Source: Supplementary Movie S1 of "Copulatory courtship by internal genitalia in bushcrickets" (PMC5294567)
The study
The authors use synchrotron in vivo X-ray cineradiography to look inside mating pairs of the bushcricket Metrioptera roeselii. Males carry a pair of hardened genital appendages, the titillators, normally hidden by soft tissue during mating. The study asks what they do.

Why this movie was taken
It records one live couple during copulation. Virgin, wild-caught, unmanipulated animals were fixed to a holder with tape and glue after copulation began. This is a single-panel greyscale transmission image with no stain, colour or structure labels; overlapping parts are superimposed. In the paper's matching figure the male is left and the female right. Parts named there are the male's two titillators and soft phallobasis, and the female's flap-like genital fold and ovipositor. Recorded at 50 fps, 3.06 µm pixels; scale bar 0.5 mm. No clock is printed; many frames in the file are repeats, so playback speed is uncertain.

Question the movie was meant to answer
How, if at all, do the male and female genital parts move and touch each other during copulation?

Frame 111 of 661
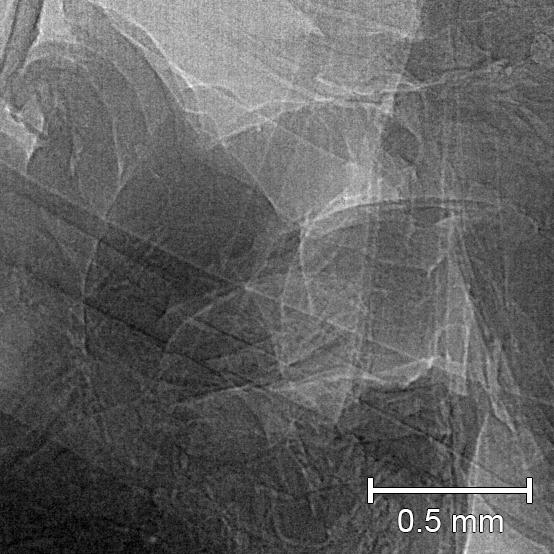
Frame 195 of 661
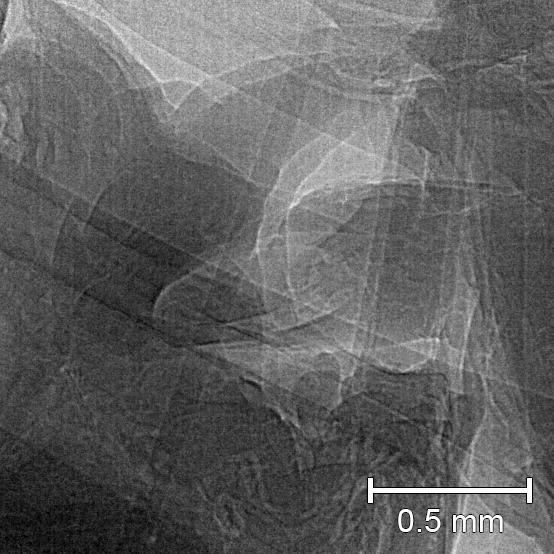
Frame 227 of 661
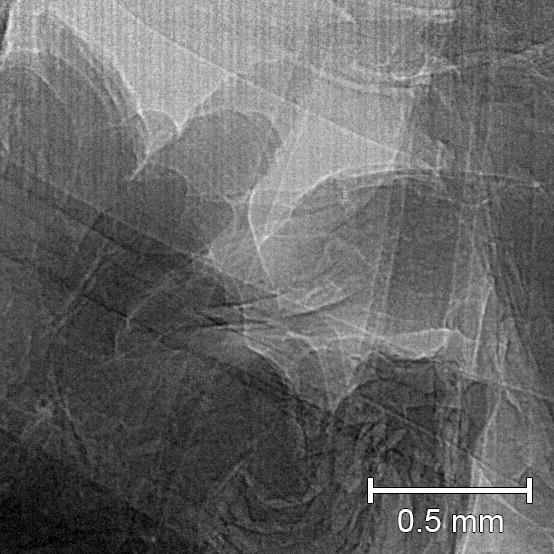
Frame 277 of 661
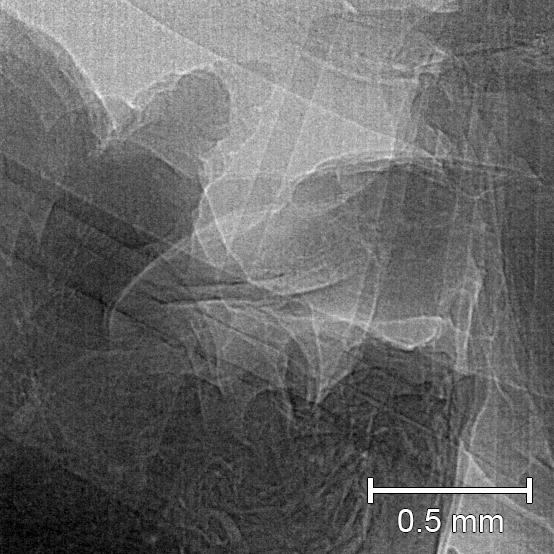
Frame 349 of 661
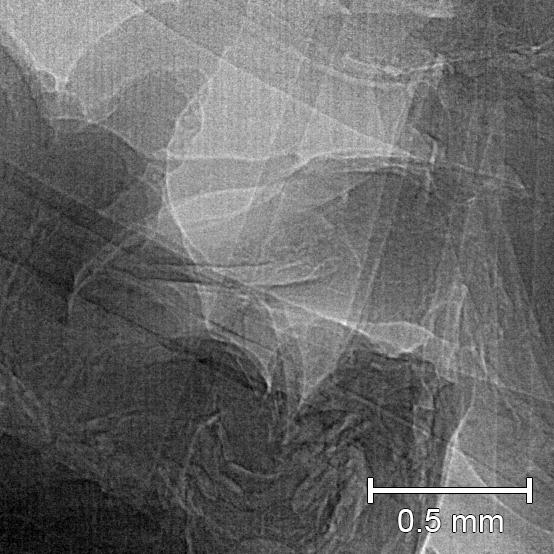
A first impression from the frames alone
Slow male withdrawal under the fast strokes, with a shrinking fold response. Two time scales are superimposed. The fast strokes continue, but the male's crease and pinch end roughly 0.4-0.45 mm behind their position at frame 111, while the female's lower sheet shifts far less. By 623-661 the fold's slender edges sit high and nearly flat, and the notes measured only about 0.03 mm of angle change there, against about 0.09 mm of free-end drop at 349-359. The labelled prongs are about 0.5 mm long, so a base shift of this size would take much of their length out of the fold (inference). The male may keep cycling his soft parts after the prongs have largely disengaged, so one copulation could contain a fold-opening phase followed by a weakly coupled phase. A stroke-by-stroke description would miss this.

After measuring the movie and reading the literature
Male bushcricket withdraws while tapping; decoupling not shown
In one X-rayed mating pair the male's genitalia pull back about 0.4 mm from the female, but her genital fold still moved with 8 of his 9 larger later strokes, so a separate disengaged phase is not shown; the last quiet stretch is too small to judge.

The first reader saw a bushcricket male slowly withdraw under his faster strokes and proposed that his titillators largely leave the female's genital fold, after which he cycles with little effect on it. Two decisive tests are unavailable: the titillator tips are not marked, and no second copulation movie can be opened. A third, gain against slow male position after frame 341, was run and is inconclusive.

The withdrawal is real in this one pair. The crease between the male's body and phallobasis retreats 0.38 mm relative to a female landmark that itself moves 0.03 mm sideways and 0.06 mm vertically. It is mostly complete by frame 351; he then re-advances until 385, retracts to 433 and oscillates about a withdrawn position.

A progressive loss of fold response is not supported. After frame 341 the fold moved in the male's direction in 8 of 9 larger strokes on both direct traces (7 and 9 of 9 on two others; female control landmarks 4 and 5 of 9), and in 11 to 15 of all 16 strokes. At 521-601, with the male already withdrawn, the response per unit stroke was as strong as at 341-451 (1.22 against 0.90, wide intervals). The final fold movement is small partly because his stroke is small: 10 px against 53 px.

Some measurements go the other way. At 451-521 the response is near zero on three of four measures. At 601-661 one measure falls to 0.00, and at 623-661 all four intervals include zero. In that window the female landmarks also move, so it cannot be read cleanly. A brief uncoupled ending is therefore not excluded. The early, deeply inserted part shows the weakest response, but the fold trace is least reliable there.

The source figure helps. Hot pixels identify Figure 2A and 2B as frames 331 and 383, and 2C looks like 411-415. The authors' contact and opening frames thus follow most of the withdrawal, with drawn tips still over the fold.

The ordinary reading is insertion, tapping and retraction. The paper says titillators tap several times, are completely retracted and are pushed in again, and that the fold rises only when they are retracted. A later study of this species counts large in-and-out and small inside movements separately. New here are only the tracked retreat and stroke counts. What moves the fold, and whether tape slippage adds to the retreat, are untested.

Verdict: retreat confirmed, separate disengaged phase not shown, low interest.

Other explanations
(1) Weakly coupled phase after disengagement (first reader): about 15%, and then only as a brief ending after about 601. For: mid-fold gain 0.00 at 601-661; all four intervals include zero at 623-661; unresponsive stretch at 451-521. Against: gains of 0.43-1.22 on four of four measures at 521-601, when the male was already withdrawn; three of four measures still 0.51-0.72 at 601-661, two with intervals touching zero. 
(2) Male slipping in tape or grip, or declining under the beam: about 10% as main cause of the net retreat. For: thorax and abdomen only taped; retreat never fully reverses. Against: re-advance at 351-385; static lines do not drift. No male landmark outside the genital region stays in view, so not excluded. 
(3) Female raising or closing her own fold: about 5%. For: net fold rise and unresponsive stretches. Against: agreement with 8 of 9 larger male strokes; no independent female signal can be separated in this image.

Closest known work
PMC5294567 (source, opened): same couple; insertion, several taps, complete retraction, fold returning up. Differs: no tracking. 
PMC7069301 (nearest other, opened): same species as Roeseliana roeselii; separates 'big' in-and-out movements (9.93 per min, n=20) from 'small' movements inside the female (18.92 per min, n=17). Same: two kinds of movement. Differs: outside counts, no fold motion. 
Left as new: only the tracked size of the retreat and the stroke-by-stroke fold response in one restrained pair. 
PMC7688094 (not opened, abstract opening only): Metaplastes ornatus subgenital plate strokes, a different organ and function.

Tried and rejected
Template tracking alone: crease lost after about 543, fold lost at 355-371 and 381-385; replaced by anchored crease tracking and a dynamic-programming fold trace. Hand-anchor bias in the fold trace: rejected, since a retrace with one seed differs by a median of 0 px after 230. Bright spike near the fold edge as a tip marker: not separable from the fold margin. Whole-image drift: rejected up to about 590; the tape-line trace was too noisy to use. My first wording, that the fold moves with each clear stroke, was too wide: counts are 8 of 9 larger strokes and 11-15 of 16 of all strokes. Gain against slow position after 341: inconclusive. S2 as a repeat: wrong phase.

